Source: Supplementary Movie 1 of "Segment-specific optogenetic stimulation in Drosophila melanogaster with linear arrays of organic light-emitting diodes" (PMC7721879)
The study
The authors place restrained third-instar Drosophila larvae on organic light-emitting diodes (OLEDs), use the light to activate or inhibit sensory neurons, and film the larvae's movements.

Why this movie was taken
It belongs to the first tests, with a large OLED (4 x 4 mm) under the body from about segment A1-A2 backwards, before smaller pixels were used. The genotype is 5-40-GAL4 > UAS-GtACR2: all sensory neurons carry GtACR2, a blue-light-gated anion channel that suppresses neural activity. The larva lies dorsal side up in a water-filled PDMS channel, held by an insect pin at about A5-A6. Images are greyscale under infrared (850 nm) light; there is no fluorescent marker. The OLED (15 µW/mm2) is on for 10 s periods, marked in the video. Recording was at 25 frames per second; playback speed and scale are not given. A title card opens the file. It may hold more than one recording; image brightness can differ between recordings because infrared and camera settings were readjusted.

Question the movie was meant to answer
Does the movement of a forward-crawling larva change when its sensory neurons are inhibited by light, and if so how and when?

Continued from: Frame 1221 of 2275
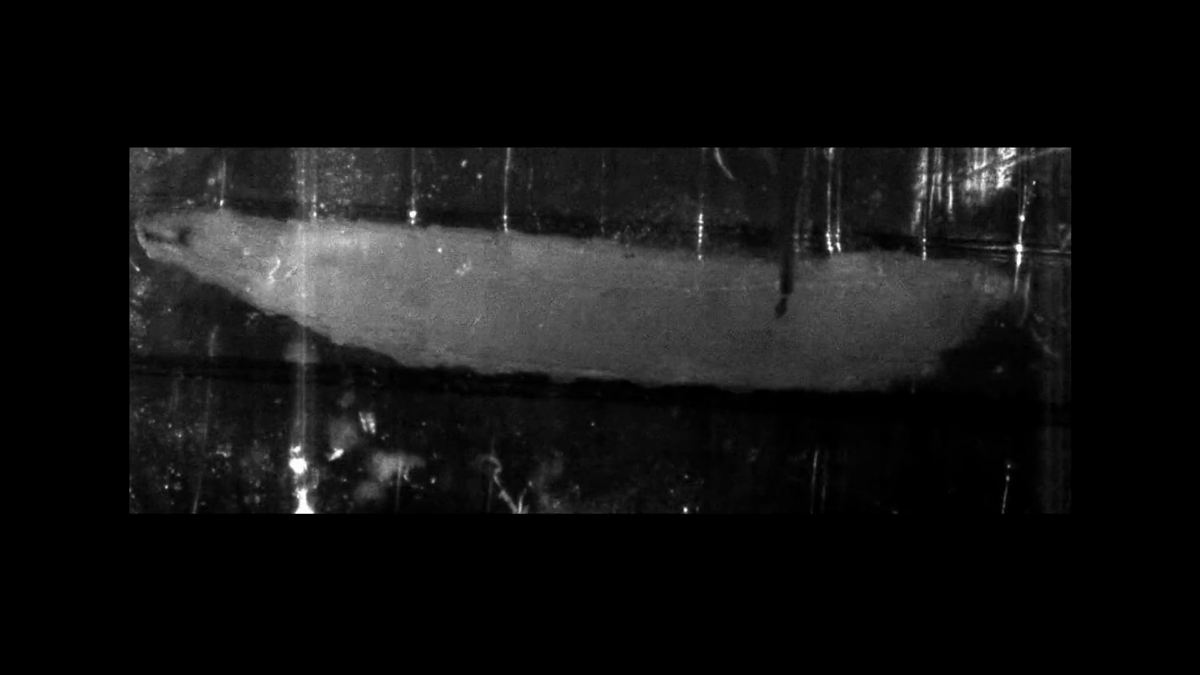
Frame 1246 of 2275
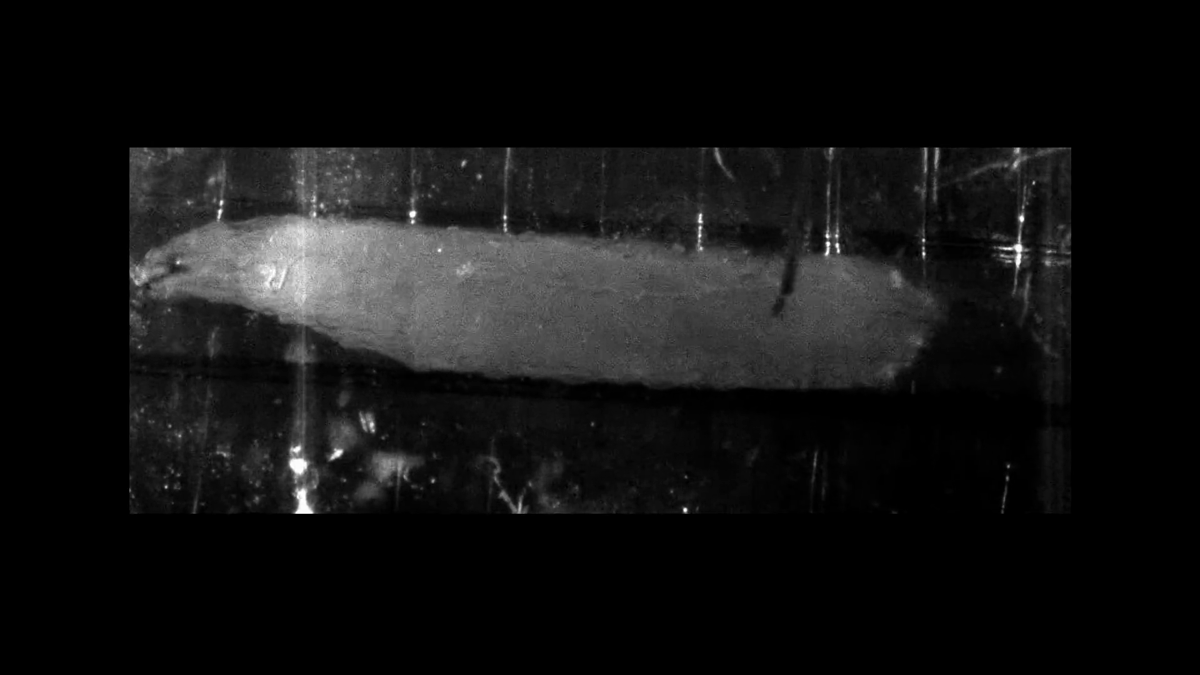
With no light-on mark shown and its sensory neurons presumably firing again, the larva launches a vigorous stride. Muscles of the rear segments shorten and draw the tail toward the pin, cutting the length behind it by roughly a third. Most of this takes about 12 frames, or 0.4 s at 30 frames per second. The head extends slightly during the same pull, as expected if rear contraction pushes viscera and body fluid forward. The tail then holds and begins to slip back, while the head reaches its furthest point and starts to retract, its mouthparts swinging toward the opposite flank.

This sequence strengthens the case for forward-stride initiation at the tail, although I can't follow a contraction band through the mid-abdomen. The pin also tilts slightly, probably loaded by the pull. The larva can therefore again recruit strong, coordinated rear contraction after the light, as expected if the silencing was reversible; this still doesn't exclude a light-evoked pause.

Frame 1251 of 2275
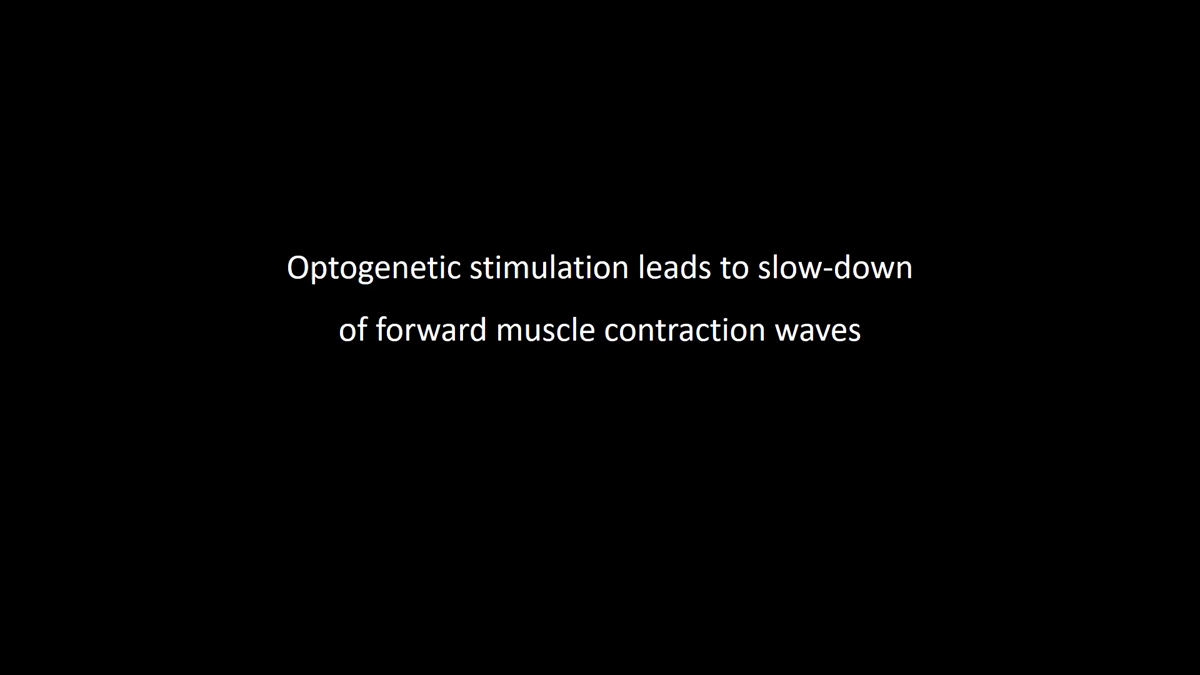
The larva can't be followed here: the first recording ends with its head just starting to retract, and a text card gives the authors' second result, that light slows forward contraction waves. This is again their claim, not yet something the movie has shown.

Slowing and immobility probably have related causes. In earlier work, larvae with silenced proprioceptors still produced forward waves, but each passed along the body much more slowly, presumably because no signal told the nerve cord that a segment had finished contracting. Slow waves under light would mean the central circuits still generate the pattern without normal feedback, whereas the stillness seen earlier would mean no wave was launched. Different larvae, depths of silencing or levels of central excitation could decide between these outcomes.

The test is whether each wave takes longer to travel, or whether waves merely become rarer. A prolonged wave would be harder to explain as a simple light-evoked pause.

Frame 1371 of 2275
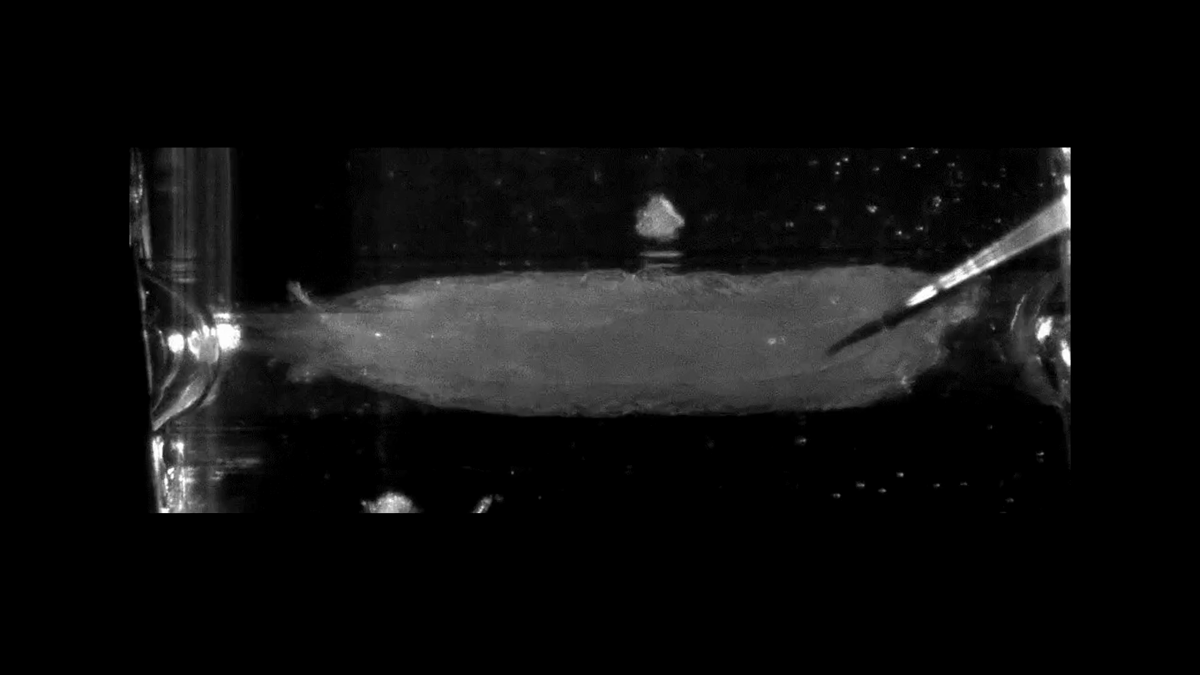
A larva is in view again in a second recording, presumably at baseline: no light-on mark is shown, so GtACR2 should be closed and the proprioceptors able to report each segment's contraction to the nerve cord. The front tapers strongly, and a pair of small finger-like projections flanks it, probably the anterior spiracles of a third-instar larva. The pin enters near the broad opposite end, which fits a posterior attachment. The mouthparts can't be picked out, so this polarity is provisional.

A wave may already be under way. Both flanks of the mid-abdomen carry a row of small folds, as expected where segments have shortened and the cuticle buckles, while a narrow tail trails behind the pin rather than being drawn up tightly. The front still reaches forward, which would fit a contraction that has left the tail but not yet reached the thorax. One posture can't confirm this or give a direction. This larva's own waves before light must set the reference speed, since pinning, body size and baseline vigour may differ from the first recording.

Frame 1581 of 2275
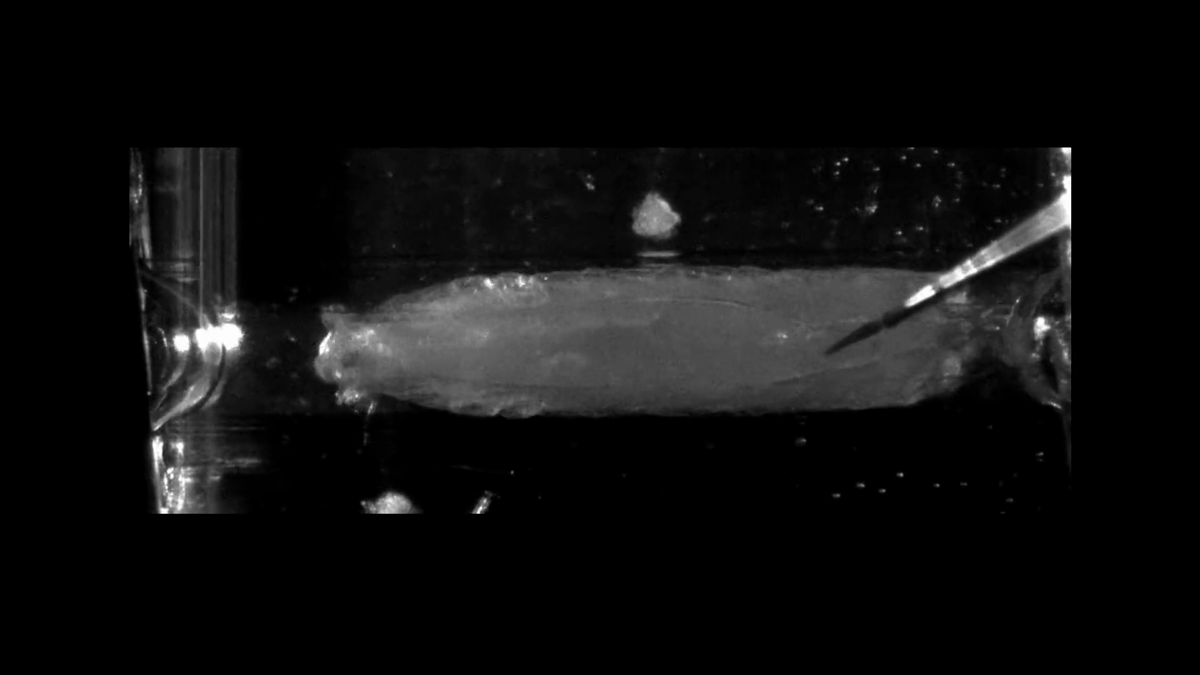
The larva is crawling in place at its baseline, and these strokes supply the reference that the light period needs. Two waves run from tail to head. Flank folds, the likely mark of shortened segments, first pass from mid-abdomen to the front of the abdomen by about frame 1430. The head then shoots forward and the tail is drawn up (near 1439), is held for about 1.5 s, and lets go near 1487. A second cluster gathers just ahead of the pin by about 1507, reaches mid-abdomen by 1550, and is now bunched behind the thorax as the head ends short and blunt. This confirms the tapered end as the head.

Segment after segment probably contracts, each reporting through its proprioceptors, since no light-on mark is shown. A wave needs about 75 frames to go from just ahead of the pin to behind the thorax, or 2.5 s at 30 frames per second, and the two waves are about 160 frames apart, or 5.3 s. This is slower than the first larva's 3.5 s rhythm, so each animal has to serve as its own reference. The thorax also bends toward one flank between waves, probably by stronger contraction on that side.

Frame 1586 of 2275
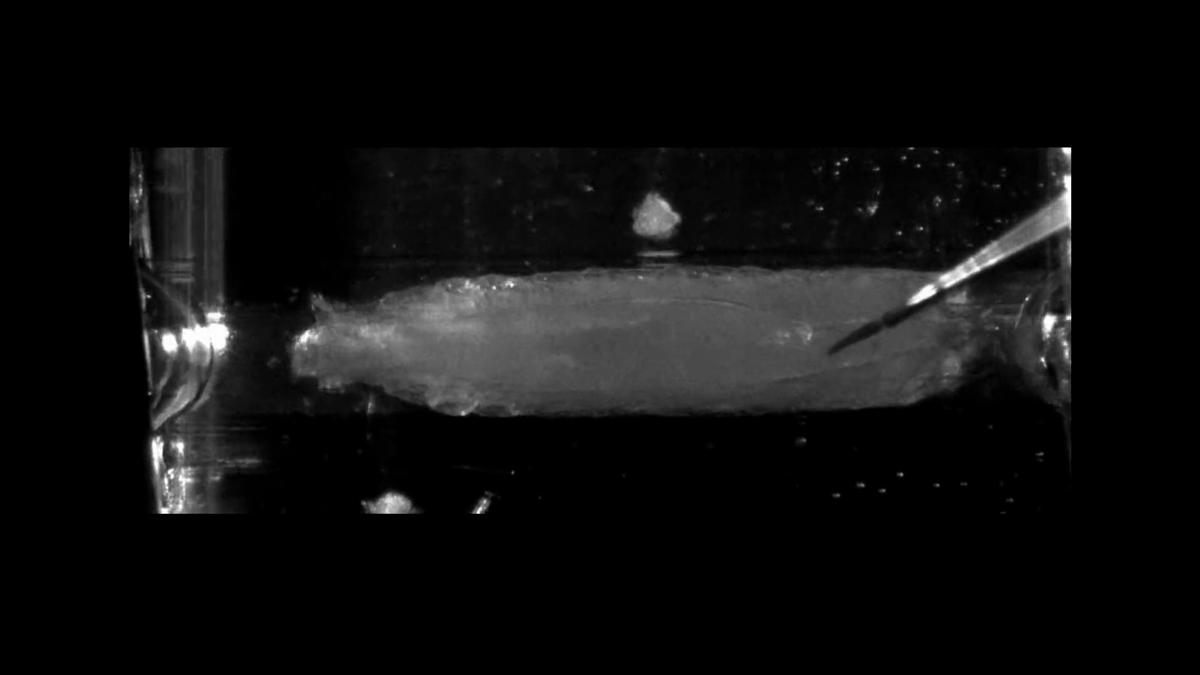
The larva pushes its head forward again, a re-extension at the front rather than a new stride starting at the tail. The blunt tip advances, the neck region lengthens and narrows, and one finger-like projection, probably an anterior spiracle, comes to stand out from the flank. Nearly all of this happens within two frames, less than 0.1 s at 30 frames per second, then the tip holds. The tail and the body behind the pin barely move.

The bunched flank folds behind the thorax also shift forward. Anterior abdominal segments may be contracting as the wave arrives and forcing body fluid into a relaxing thorax, though the folds could equally be carried along as the front lengthens. Such a fast thrust shows that head position is a poor clock for wave speed, so the passage of contraction along the abdomen must serve for the comparison. No light-on mark is shown, so this still belongs to the baseline.

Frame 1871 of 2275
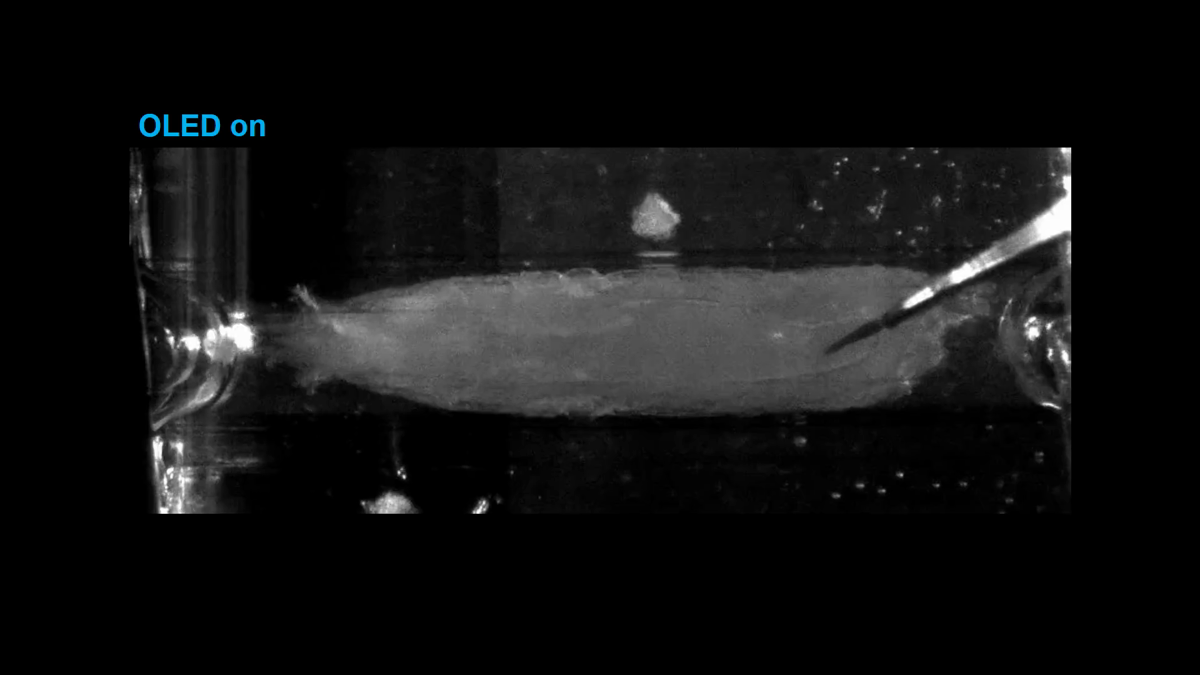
The larva's next wave stalls when the light comes on, then resumes slowly. The baseline wave ends with a head thrust, and the tail is drawn up near frame 1607. By 1665 the rear is letting go and flank folds have gathered ahead of the pin, so a new wave is leaving the tail. The light comes on at about 1671. The folds then stop advancing and slip slightly back, and within about 1 s the tail is drawn up a second time. The larva holds this posture, with movement falling to about a fifth of baseline, until the tail suddenly lets go near 1767. The folds then move forward again, but by 1871 they have only reached the front half of the abdomen. Before light, a wave would have reached the thorax within this time of the tail's release.

Central circuits can probably still pass excitation forward, but without proprioceptors reporting that each segment has contracted, the handover falters near the rear and then runs late. In other work, removing this feedback slowed waves several-fold or stopped them (PMC4959844). A light-evoked startle could explain the stall, but less easily the slow travel afterwards.

The lit ground begins nearly two-fifths of the body length behind the head, so the thorax and foremost abdomen are probably less exposed than in the first larva.

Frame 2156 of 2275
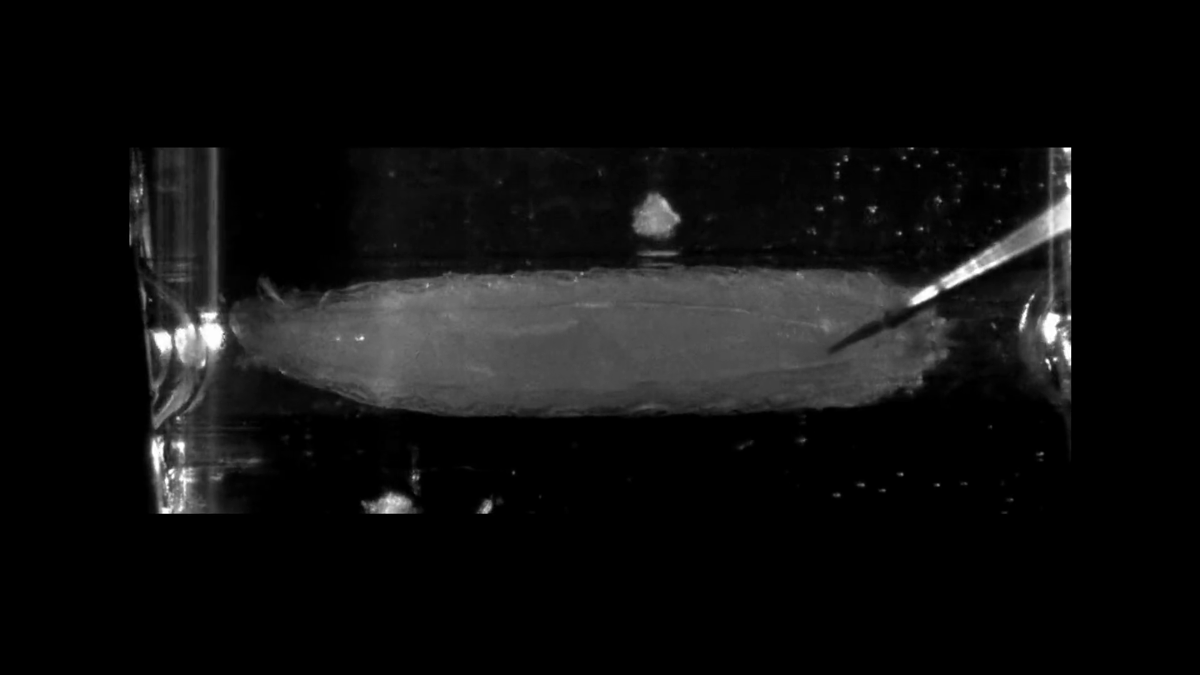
The larva carries its delayed wave through to the head, then returns to a faster rhythm as the light ends. Still under the OLED, shortened segments bunch just behind the thorax on both flanks at about frame 1925, and the head shoots forward near 1939. This wave arrives about 335 frames after the one before light, or 11 s at 30 frames per second, against 160 frames between the two baseline waves. Much of the delay is the stall at the rear, but the travel is slow too: folds take about 60-90 frames from mid-abdomen to the front of the abdomen, where they took about 40-50 at baseline.

The tail begins to draw up again about half a second before the light goes off at about 1971, and finishes just after. This wave moves without a stall. Its folds cross the same stretch in about 40-50 frames and reach the thorax near 2135, about 210 frames after the lit wave. The tail is drawn up once more by 2156. Returning proprioceptive feedback probably restores the handover from segment to segment.

Slowing under light is thus measurable and reversible here, although it rests on one lit wave. The thorax also bends sideways again after the light, as at baseline.

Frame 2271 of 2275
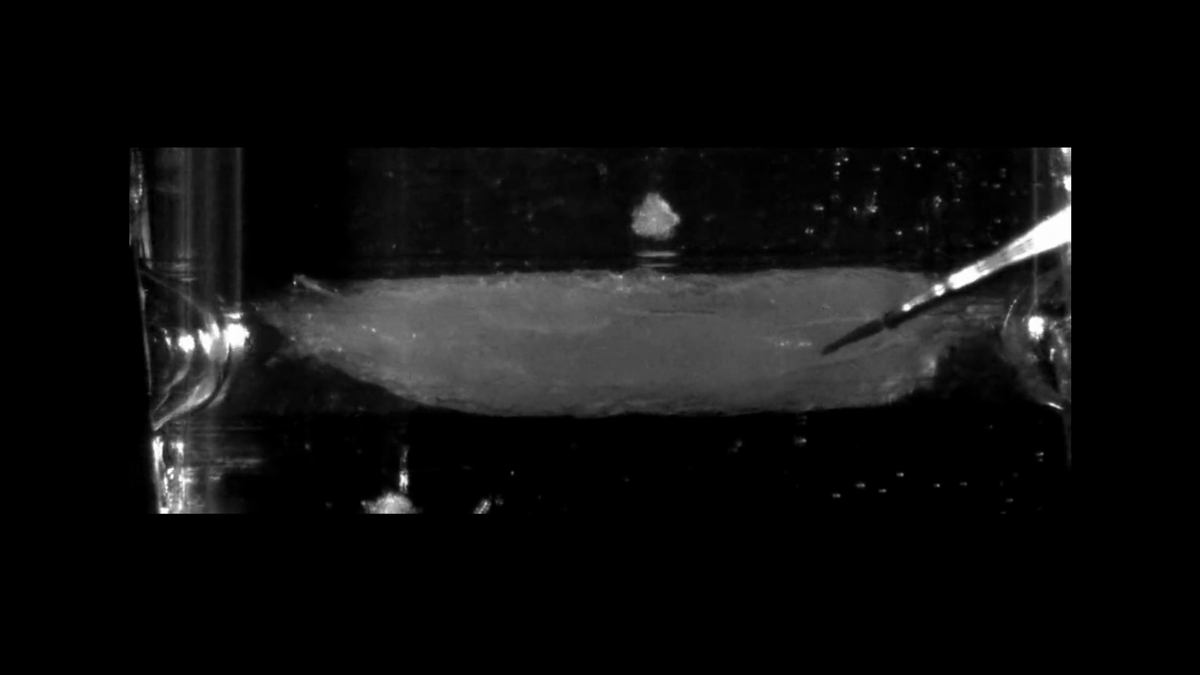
With the light off, the larva carries one more forward wave into its abdomen as the recording nears its end. The drawn-up rear releases first: the narrow tail starts to slide out near frame 2187 and is back to nearly its full length by about 2213, as expected if the hindmost muscles relax once contraction has passed forward. Meanwhile flank folds, the likely mark of shortened segments, creep from just ahead of the pin at 2194 to mid-abdomen by 2271, and the head slowly retracts. The contraction has not clearly reached the thorax.

The folds cross roughly 15% of the body in 77 frames, about 2.6 s at 30 frames per second, a little longer than the 60 or so the previous unlit wave took over this stretch. Waves therefore vary without light, perhaps because the pinned larva is tiring or has not fully recovered. This wave nevertheless moves on without the stall and second tail draw-up seen at light onset, and the recording ends before its full travel time can be known.

The movie thus shows a reversible stop in the first larva and, in the second, a wave that stalled and then ran slowly under light. Each rests on a single light period.

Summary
Larval crawling depends on nerve-cord circuits that drive body-wall muscles in waves from tail to head. From other work, sensory feedback reports each segment's contraction and speeds the wave onward; without it, waves slow several-fold or may stop (PMC4959844). GtACR2 should silence that feedback in blue light. Times assume 30 frames per second, since each 10 s lit period spans about 300 frames.

The first larva pulls up its tail about every 3.5 s before light and sends contraction forward (frames 337-631, 11-21 s). Light comes on near 631. One more tail pull and head reach follow on schedule, but no wave travels forward, and by about 680 the larva is still. It stays so, with its head slowly slipping back, until light-off near 935 (31 s). Movement restarts about 0.3 s later, and strides return (945-1246, 31-42 s).

The second larva's waves reach the thorax about 160 frames (5.3 s) apart before light (1430, 1590). When light comes on (1671, 56 s), a wave leaving the tail stalls and the tail is drawn up again until 1767. The wave then runs slowly to the thorax (about 1927). Light goes off near 1971 (66 s), and the next wave arrives after about 210 frames (2135).

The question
Yes, movement changes in both larvae, within about 1-2 s of light onset. In the first, crawling stops: body movement falls to about a tenth of baseline from 680 to 935, with one tail pull where about three were expected, and recovery begins within 0.3 s. The claimed relaxation is supported by the slowly slipping head and smoothing rear folds, but the body shortens by about 5% and tension was not measured. In the second, the wave stalls for about 3 s, then takes 60-90 frames from mid-abdomen to the front of the abdomen, against 40-50 before and after. The claimed slowing is therefore visible, though it rests on one lit wave, and a later unlit wave also began rather slowly. In another movie of the study, a 5-40-GAL4 larva without the channel kept its stroke rhythm at the same 15 µW/mm2 (about 138 frames between strokes in light, 138-150 around it), so a response to light alone is unlikely, though that is one animal.

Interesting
Both larvae draw up the tail soon after light onset and then hold it (643-935; 1703-1767). Starting a stride may need less sensory input than passing it forward, so contraction stays at the rear until feedback or central excitation recovers. I am confident of the sequence, less of the cause. Light pulses timed to different wave phases, with motor-neuron calcium imaging, would test it.

After light-off, the first larva pulls its already drawn-up tail further, holds it about 1.5 s, and only then lets the rear go and retracts its head (945-1050). The halted stride may resume where it stopped, as after brief motor neuron silencing (PMC3247229), or a new one may begin. Imaging segmental activity across light-off would decide.

The stop was complete in the larva whose lit area began near the thorax, and partial in the one whose lit area began nearly two-fifths of the way back (633, 1673). The number of silenced segments may set the strength of the effect. Individual vigour is an equally good explanation, so confidence is low. Moving the light border along one larva would test it.

